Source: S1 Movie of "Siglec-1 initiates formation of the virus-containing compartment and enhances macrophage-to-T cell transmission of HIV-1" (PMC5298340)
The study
HIV-infected macrophages hold virus particles in an apparently intracellular virus-containing compartment (VCC), whose origin is unclear. The authors use cultured human monocyte-derived macrophages (MDMs) and test how virus or virus-like particles (VLPs) interact with them and what Siglec-1, a surface lectin that binds gangliosides on the viral envelope, does in this.

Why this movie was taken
It is the live-cell companion to a fixed-cell time course, following one MDM exposed to non-infectious VLPs lacking Env. Green: HIV-1 Gag-EGFP VLPs. Blue: Hoechst-33342 (nuclei). The grey background looks like transmitted light (not stated in the paper). Siglec-1 is not labelled here. Single panel; Zeiss LSM780 confocal, 40x water objective, 37°C, 5% CO2. Stacks of 8–12 planes 1 µm apart were taken every 2.5 min; the movie shows a single Z-plane. Printed clock runs from 0.0 to 6.9 h; scale bar 20 µm. Many file frames are duplicates.

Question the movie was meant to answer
Where are the added VLPs relative to the macrophage, and does their distribution change over the hours filmed?

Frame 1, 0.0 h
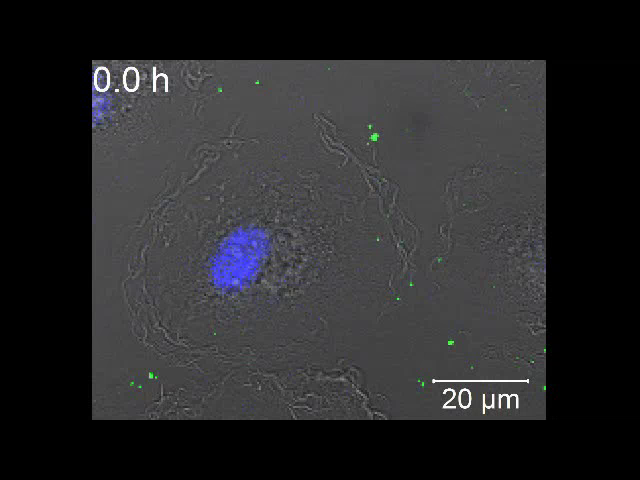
A monocyte-derived macrophage lies spread and flat, and it is about to meet HIV-like particles that cannot infect it. Each VLP is a shell of Gag-EGFP wrapped in membrane taken from the producer cell. Lacking Env, the particles cannot engage CD4 and coreceptor to fuse, but their membrane can still carry gangliosides. The macrophage surface lectin Siglec-1 binds these, and in dendritic cells such binding is known to gather particles into deep, surface-connected pockets. Macrophages also constantly ruffle, fold and internalise their membrane, so captured particles could stay on the surface, enter a sheltered compartment or go on to degradation. Because the cell makes no Gag of its own, any Gag-EGFP that builds up with it must have come from outside.

At the start, the cell holds almost no VLPs. Its folded margin, probably ruffles, encloses broad thin cytoplasm, with granular, organelle-rich cytoplasm beside the Hoechst-stained nucleus. Gag-EGFP spots are sparse and lie mostly beyond or near the margin, with a few over the thin periphery and none clustered by the nucleus. The larger spots are probably VLP clumps, since single particles are below the resolution limit. A single plane cannot show whether the spots over the cell are bound or internalised.

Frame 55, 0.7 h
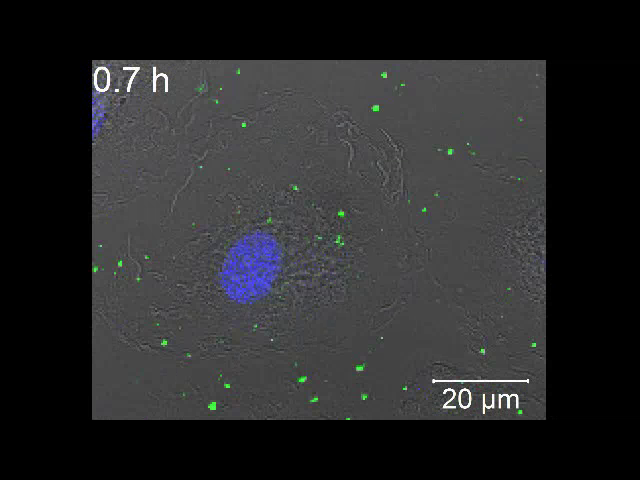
The macrophage has begun to gather VLPs centrally, although most are still scattered. Gag-EGFP spots first appear over its granular, organelle-rich cytoplasm at about 0.4 h, and by 0.6–0.7 h a few sit close together there, roughly 10–12 µm from the nucleus. Because the group persists while many spots outside the cell change place between frames, these particles are probably held by the cell rather than drifting past.

The margin keeps folding and reshaping throughout. Particles bound at the surface, perhaps by Siglec-1, could ride inward on rearward-flowing cortical actin, which moves at 1–5 µm per minute along protrusions of other cells and carries bound virus with it (PMC2518865), fast enough for this interval. In other macrophages, captured VLPs also travel inward in tubules drawn from the surface membrane (PMC11925468). Ruffles closing into macropinosomes, or VLPs settling directly onto the cell's upper surface, would also fit, as no single spot can be followed in from the edge. More VLPs now surround the cell too, so local supply may have risen through settling, or a slight focus shift may reveal more of them.

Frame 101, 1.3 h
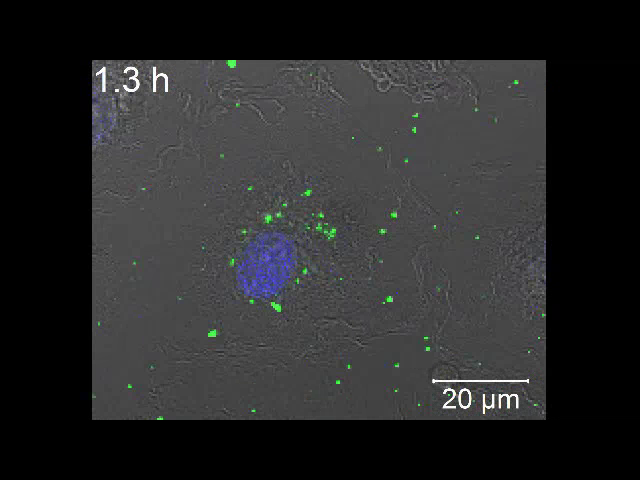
The macrophage is now concentrating VLPs around its nucleus faster than they appear over its thin periphery. The early group persists and gains Gag-EGFP spots from about 1.0 h, although it dims at times, probably as particles leave the focal plane. By 1.3 h it is a tight patch about 7 µm from the nucleus, and other spots lie close around much of the nuclear edge. The nucleus itself has shifted a few micrometres toward the patch, so part of the narrowing gap is nuclear movement.

Settling alone should scatter particles more evenly over the cell, so this central bias favours active gathering. Captured VLPs could be swept inward on surface membrane into folds or pockets, or be internalised and carried by dynein along microtubules, which in many cells converge near the nucleus. The several separate foci suggest multiple collection sites, not yet one large compartment. Whether these sites are closed or still open to the medium cannot be told here.

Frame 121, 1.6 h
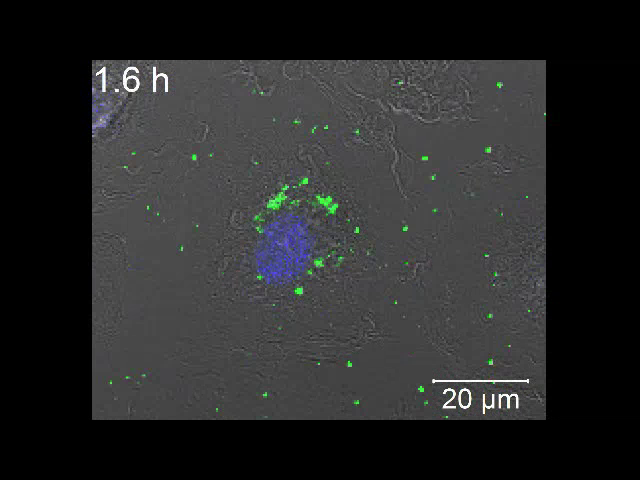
The macrophage is now building larger VLP stores from its scattered foci. Sparse spots along the nuclear edge next to the early patch fill in from about 1.4 h into an elongated cluster some 6 µm long, while the early patch itself becomes denser. By 1.6 h smaller spots also gather on the opposite flank of the nucleus. Nearby spots probably merge, but the total Gag-EGFP around the nucleus also rises by about half, so more VLPs are probably arriving, though some could have entered the focal plane from above or below.

One arrival can now be followed. A small Gag-EGFP spot over the thin cytoplasm moves inward at every step, about 5 µm in 15 minutes, and its distance from the nuclear edge falls from about 18 to 9 µm, partly because the nucleus also moves toward it. So slow and steady a path suits a particle held by the cell and carried with surface membrane or in a tubule or vesicle, not one drifting in the medium.

The nucleus moves about 5 µm, and both clusters and a bright spot at its far edge move roughly with it, which strengthens the case that the cell holds these VLPs. They may sit in neighbouring endosomes or in connected membrane folds; lobed clusters suit either. The thin cytoplasm carries no more spots per area than the surroundings, so VLPs do not pile up there.

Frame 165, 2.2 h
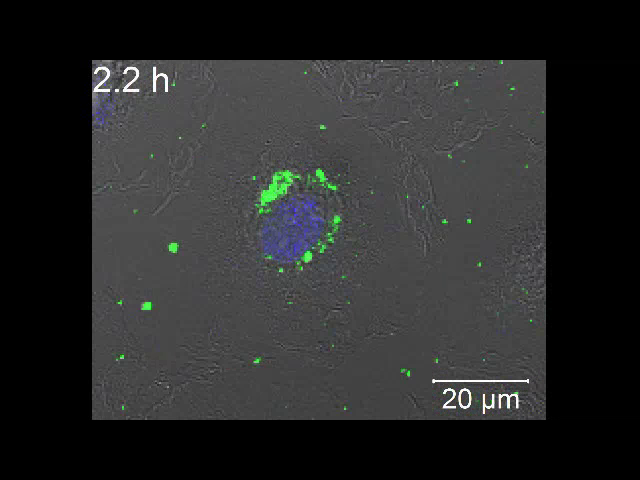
The macrophage is now consolidating its VLPs unevenly, with one store becoming dominant. The elongated cluster beside the nucleus fills in its gaps by about 1.9 h, then broadens, and by 2.2 h is a dense, lobed mass roughly 10 µm long. The early patch does not keep pace: it narrows to a short strand from about 1.9 h. Its VLPs may have joined the larger store, but no transfer is visible and part of it may simply have left the plane.

On the opposite flank, spots once up to about 10 µm from the nucleus now form an arc within a few micrometres of it. The nucleus shifts about 5 µm, but the spot followed earlier also keeps moving inward at about 0.3 µm per minute and joins the arc by about 1.8 h, so this is more than nuclear displacement. Fusion of VLP-filled endosomes, or folding together of VLP-bearing surface membrane, could produce such irregular masses. Gag-EGFP around the nucleus covers about half as much area again by the end, while the thin periphery holds no more spots than the surroundings, so delivery to the centre probably continues without a pile-up on the way.

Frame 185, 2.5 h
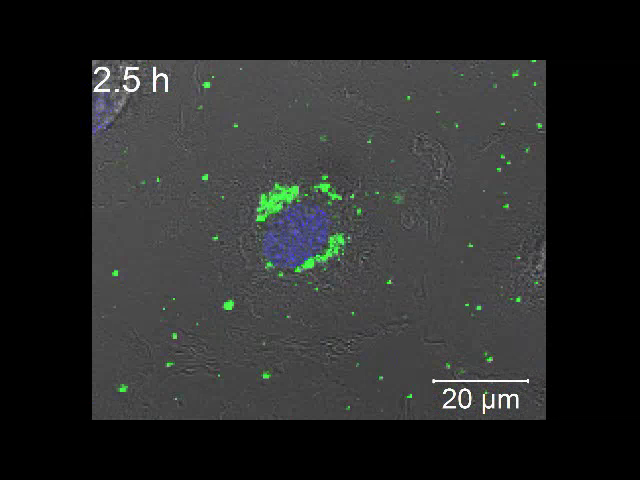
The macrophage is now consolidating VLPs on the opposite flank of its nucleus, so the earlier store is no longer alone in becoming large. The separate Gag-EGFP spots there begin to join soon after 2.2 h, and by 2.4–2.5 h they form a thicker, nearly continuous band about 12 µm long, following the nuclear edge. The nucleus moves only 1–2 µm meanwhile, so its displacement does not explain the band.

The dense store flickers in outline but ends about a quarter larger in this plane, and the early patch persists as a branched strand. Neither was therefore drained to build the band; with total Gag-EGFP around the nucleus up by nearly half, new arrivals or VLPs from nearby planes are likelier sources. Filling of gaps would fit clustering or fusion of endosomes, but also loading of a pre-existing network of connected membrane pockets, such as uninfected macrophages are known to contain (PMC3751737). Because the stores remain separate in this plane, the cell appears to enlarge several collection sites in parallel, although they could connect above or below.

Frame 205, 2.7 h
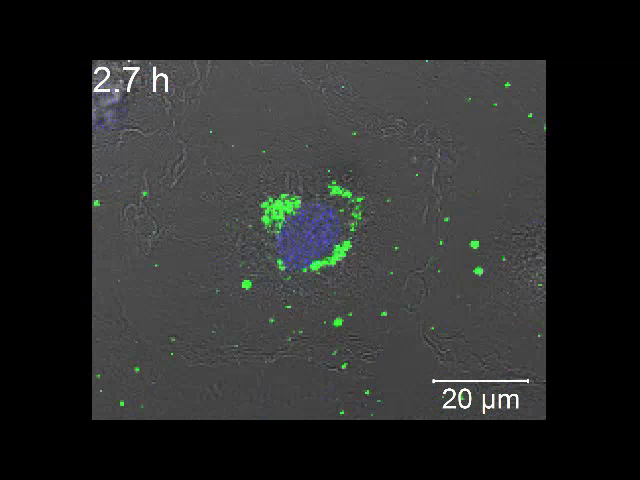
The macrophage now appears to be delivering larger VLP clumps inward. Two bright Gag-EGFP clumps can be followed step by step: one travels about 6 µm toward the nucleus at roughly 0.4 µm per minute, while the other leaves the folded margin and covers about 7 µm at roughly 0.7 µm per minute. The nucleus moves only about 2 µm, and both gaps narrow. This directed motion differs from the reshuffling of particles outside and resembles the slow inward path of the small spot followed before, so peripheral capture is now better supported. Transport with surface membrane on rearward-flowing actin would fit, although these speeds lie below the 1–5 µm per minute reported along protrusions of other cells (PMC2518865). Membrane tubules, which carry VLPs inward in other macrophages (PMC11925468), or slow-moving macropinosomes would also fit; dynein-driven vesicles often move faster, in bursts. Neither clump has yet reached a store.

Meanwhile, new spots fill the space between the early patch and the opposite band from just after 2.5 h, forming a loose chain around the nuclear edge. The stores may be joining into one network, or a new site may be loading between them. The dense store becomes more compact and grainy, perhaps partly through a focus change.

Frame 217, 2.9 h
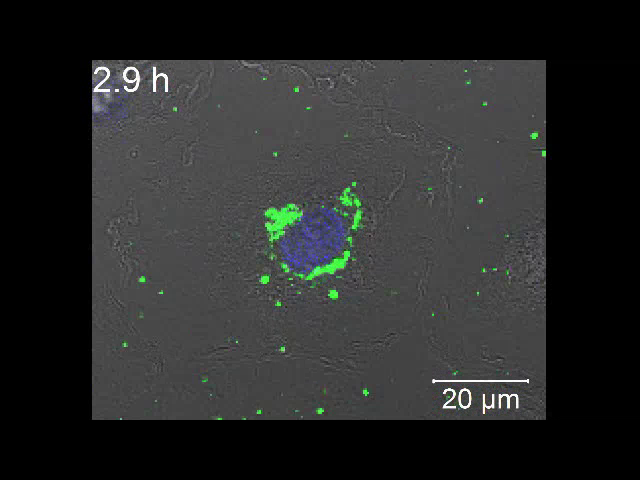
The macrophage is still hauling the same two VLP clumps inward, and neither has yet joined a store. One moves about 4 µm at a fairly steady 0.4 µm per minute. The other covers nearly 6 µm, then barely moves in the last 2.5 min, about 4 µm short of the band beside the nucleus. The nucleus shifts only about 1 µm, so the clumps really are closing in. Slow rearward membrane flow still fits best; the stall may mark where that flow weakens or the cytoplasm thickens, though one step could be chance.

The chain between the early patch and the band persists and tightens: loose Gag-EGFP spots become a short strand along the nuclear edge, with gaps still at the band. That makes a passing focus change less likely and fits loading of linked pockets or clustering endosomes. The dense store looks solid again without clear growth, so its earlier graininess was probably partly focus.

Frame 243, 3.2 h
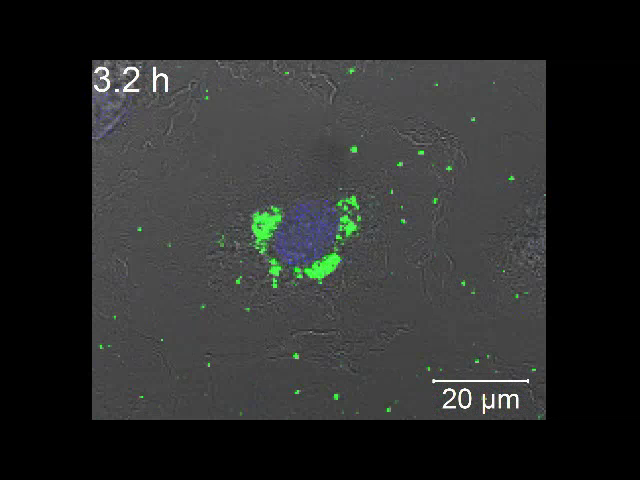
The macrophage now delivers its captured clumps into the perinuclear stores. The clump that had paused about 4 µm short of the band creeps on at about 0.3 µm per minute, touches the thickening band by about 3.1 h and is no longer distinct by 3.2 h, so it slowed near the nucleus rather than stopping. The other clump joins small spots at the nuclear edge and becomes part of a short, lobed cluster. The nucleus shifts only about 2 µm, so this is real transport.

The band shortens and roughly doubles in thickness, partly by taking in the clump and probably also by folding or drawing together. Surface-connected pockets could receive VLPs sliding in on membrane; a macropinosome fusing with an endosomal store would look similar, and mere overlap in this plane is possible. The dense store rounds up without clear growth. The early patch breaks into clustered spots, and its chain to the band thins, so that link is less secure than it seemed.

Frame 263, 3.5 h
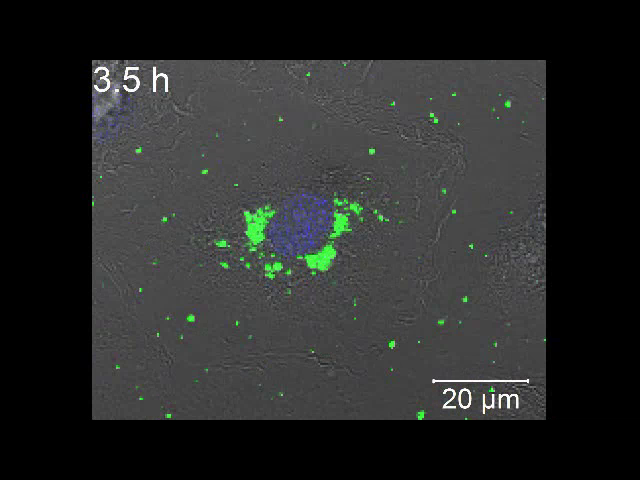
The macrophage is now drawing two neighbouring VLP stores together while new foci load in other parts of its central cytoplasm. The loose spots along one side of the nucleus condense from about 3.3 h into a solid mass. A thread of Gag-EGFP about half a micrometre to a micrometre wide already ties this mass to the thick store next to it from about 3.3 h; it thickens by 3.4 h and is back to the barest contact at 3.5 h. The nucleus and the dense store on its other side shift together by about 2 µm, so both probably moved with the cell centre. The thick store becomes shorter and stubbier, but only at the last time point, so rotation or a focus change could account for that.

Between the separate stores, Gag-EGFP spots multiply and brighten over the granular cytoplasm from about 3.3 h. New VLP arrivals probably contribute, though small pieces shed from a store would look similar. A string of spots now also reaches about 10 µm out from the condensing side. It could be VLPs lined up in a membrane fold or travelling along one route; an outer spot has come nearer over the last few minutes, which favours inward movement.

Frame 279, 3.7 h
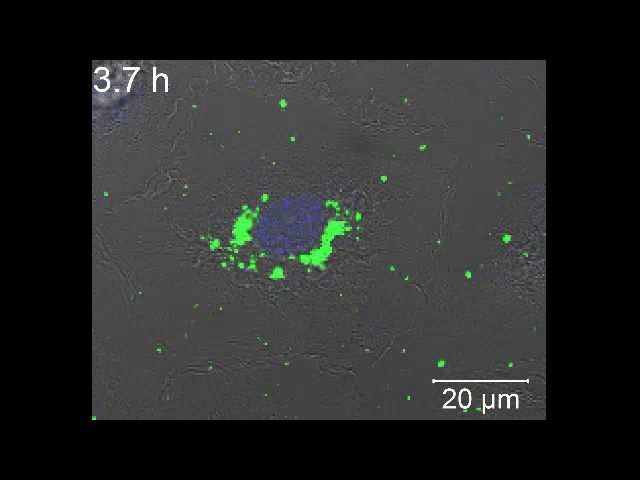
The macrophage now joins two VLP stores into a single band along one side of its nucleus. The thread between them widens to about 1 µm almost at once, thins again around 3.6 h, then fills in, so by 3.7 h Gag-EGFP is continuous for about 13 µm through a neck about 1.5 µm wide. The thick store's stubbiness at 3.5 h was brief, probably rotation or focus. Because the thread widens and narrows repeatedly before the link broadens, gradual connection is likelier than one fusion event; linked membrane pockets or clustered endosomes still both fit.

The string of spots beside this band draws inward. Its outermost bright spot moves about 5 µm toward the nucleus, mostly before about 3.6 h, against a 2 µm nuclear shift in the same direction. This settles the string's direction and again fits slow membrane flow.

Across the nucleus, the dense store stays separate. Between them, several foci pack into one clump without approaching the nucleus, so VLPs also coalesce locally.

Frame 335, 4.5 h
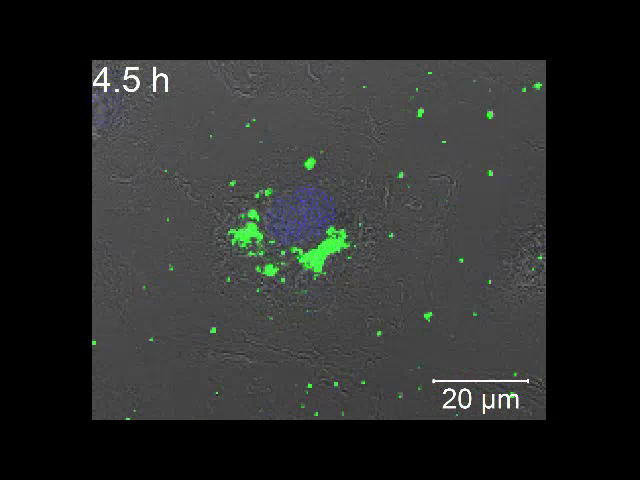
The macrophage is now remodelling its VLP stores more than obviously adding to them: total Gag-EGFP area around the nucleus dips slightly around 4.1–4.2 h and is back at its starting level by 4.3 h. Beside the nucleus, the dense store thins to a strand by about 4.1 h while foci just outside it swell and reach it by 4.2 h. By 4.5 h most of this Gag-EGFP forms one lobed mass, with a smaller piece left behind. The store therefore probably redistributes into its neighbours, as linked membrane pockets or clustered endosomes could both do, although a tilt through the plane may contribute.

Across the nucleus, the joined band never comes apart, its neck staying about 1.5–2 µm wide, and it covers about a quarter more area by 4.5 h, with broader lobes, as spots near its far end are no longer separate. So the link looks lasting.

The nucleus moves about 3 µm early on, and the stores follow only partly, leaving it offset from them; they are not rigidly tied to it. A large clump near the nucleus at 4.5 h appears without a visible approach, so its capture is uncertain.

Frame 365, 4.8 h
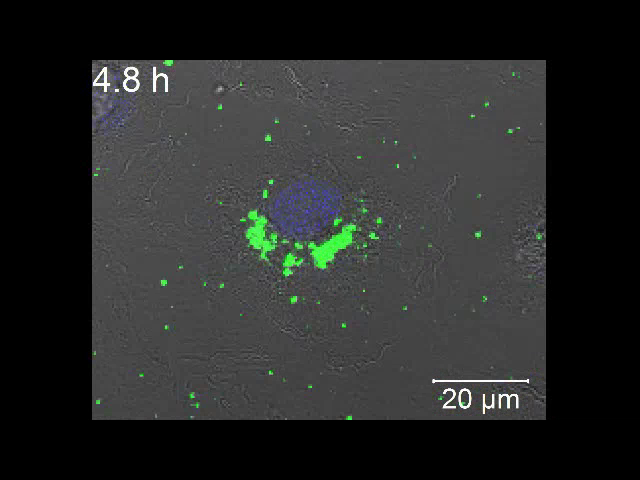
The macrophage is again feeding its VLP stores from outside while drawing them closer together. A bright Gag-EGFP clump, first seen over the surrounding cytoplasm around 4.6 h, moves step by step about 6–7 µm inward at roughly 0.5 µm per minute and reaches the edge of the small store between the two large ones. The nucleus shifts only 1–2 µm meanwhile. The earlier slow, directed delivery therefore still operates, and membrane flow remains a likely driver.

That small store also approaches the joined band, with the gap falling from about 4 to 2 µm, mostly in the first minutes. Across from the band, the lobed mass reconnects with its leftover piece, stretches along the nuclear edge and covers about half as much area again, another sign that these stores are deformable and perhaps linked. The joined band becomes smoother and loses about a fifth of its area as a side extension separates. Total Gag-EGFP barely changes, so this looks mainly like redistribution, although a tilt through the plane could contribute. New small spots persist beyond the band's far end from about 4.6 h, probably a newly loading area. The large clump near the nucleus at 4.5 h vanishes at once, so it was probably never captured.

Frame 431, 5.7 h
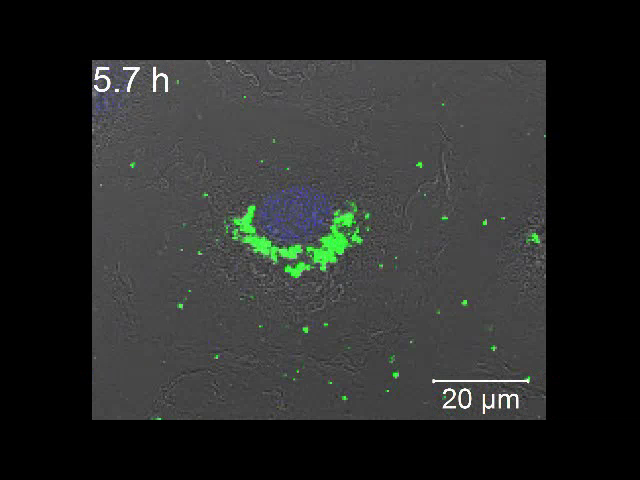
The macrophage is now linking and enlarging its separate VLP stores into a nearly continuous crescent, roughly 25 µm across, around one half of its nucleus. Small foci between the two large stores fill in along the nuclear edge from about 5.0 h, and the stores first join there within minutes. The link then breaks and re-forms, around 5.2 h and again around 5.5–5.6 h, and at 5.7 h a narrow gap is open once more. Beyond the band's far end, the scattered spots thicken and connect to it from about 5.3 h, so that newly loading area was genuine. The small outer store touches its neighbours repeatedly from about 5.2 h but separates each time, so its connection is not secure.

The nucleus shifts only 2–3 µm, too little to explain the crescent. Its opposite half stays almost free of VLPs, which suggests a preferred collection zone, perhaps a membrane-pocket network or endosomes gathered near the microtubule-organising centre. Gag-EGFP area around the nucleus rises by about a fifth, so VLPs are probably still being added, although no arrival can be followed here. A neighbouring cell also shows a small persistent Gag-EGFP cluster over its granular cytoplasm from about 5.2 h, hinting that central gathering is shared.

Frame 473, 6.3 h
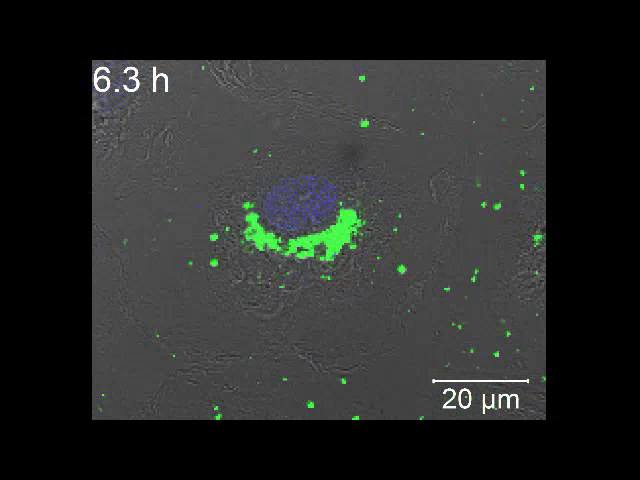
The macrophage now closes its VLP crescent, then compacts it rather than clearly enlarging it. The gap between the two arms fills at about 5.8 h, and Gag-EGFP stays continuous around this half of the nucleus for about 20 minutes before the junction weakens near 6.2 h. The small outer store flattens from about 5.9 h, draws closer to the nuclear edge, and by 6.3 h is no longer separate from the central part of the crescent. Its earlier insecure contact has thus become a merger, at least in this plane. Loose Gag-EGFP spots at the joined band's far end close into a solid mass from about 6.0 h, and the crescent's span falls slightly, from about 27 to 25 µm, while the nucleus shifts only 2–3 µm.

The central segment, previously continuous with the lobed mass, now joins the band across the old gap and thins on its other side. Such exchange of partners suits a deformable network of membrane pockets, though clustered endosomes could rearrange similarly. Because the signal appears saturated, VLPs could still be packing more densely unseen. New clumps lie over the nearby cytoplasm, but none is clearly followed inward. The neighbouring cell's cluster persists, strengthening the hint of shared behaviour.

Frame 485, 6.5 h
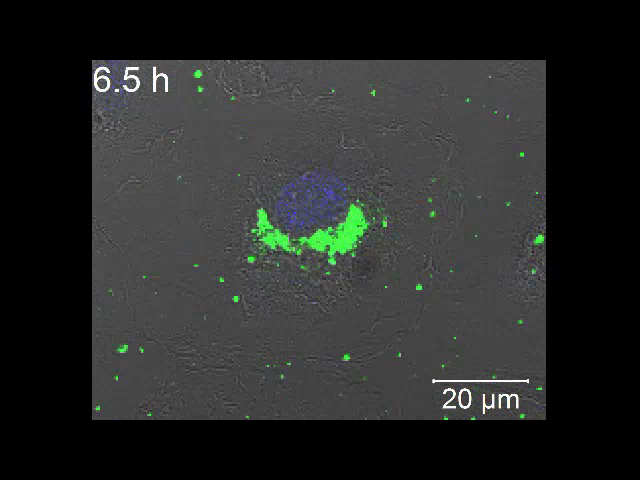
The macrophage is still importing VLPs late in the recording, so the crescent's compaction has not ended delivery. A Gag-EGFP clump over the granular cytoplasm beside the lobed mass can be followed step by step and advances at about 0.8 µm per minute. The nucleus and crescent drift about 2 µm in the same direction, ahead of it, yet the clump closes its gap to the store from roughly 7 to 3 µm. The speed resembles earlier deliveries and again suits slow membrane flow, though it has not yet arrived.

Small spots just outside the joined band come into contact with it by 6.4 h and persist as a short knob, probably local merging. The crescent otherwise keeps its roughly 25 µm span and stays along the same half of the nucleus. Its two arms lose their thin link at about 6.4 h, leaving only scattered spots across the junction. That could mean two compartments pressed together, or one network whose connection lies mostly outside this plane.

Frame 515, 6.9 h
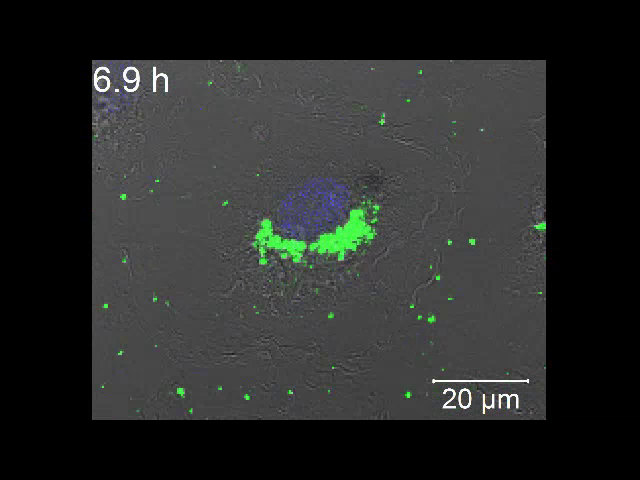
The macrophage completes its late delivery and keeps feeding the crescent from several sides. The clump that was still a few micrometres from the lobed mass reaches it by about 6.6 h and persists as a knob. Small Gag-EGFP spots on the cytoplasmic side of the junction, away from the nucleus, also close up and merge with that arm, and a spot beyond the joined band reaches it by 6.8 h. New spots persist past the band's tip along the nuclear edge, probably another loading area.

The junction links again by 6.6 h, fragments around 6.7 h and ends as a narrow gap, so the arms are still not one continuous store in this plane.

From scattered particles, the cell has thus built a stable perinuclear store about 25 µm across. GFP dims in acid, with a pKa near 6, and GFP inside HIV particles can report a fall in endosomal pH (PMC3739801), so persistent brightness argues against most VLPs sitting in strongly acidic lysosomes, although saturation could hide partial loss. In other work the virus-containing compartment of infected macrophages is near neutral (PMC11925468), which would fit. Surface-connected pockets or mildly acidic endosomes remain possible; without a membrane or Siglec-1 marker, the movie cannot choose.

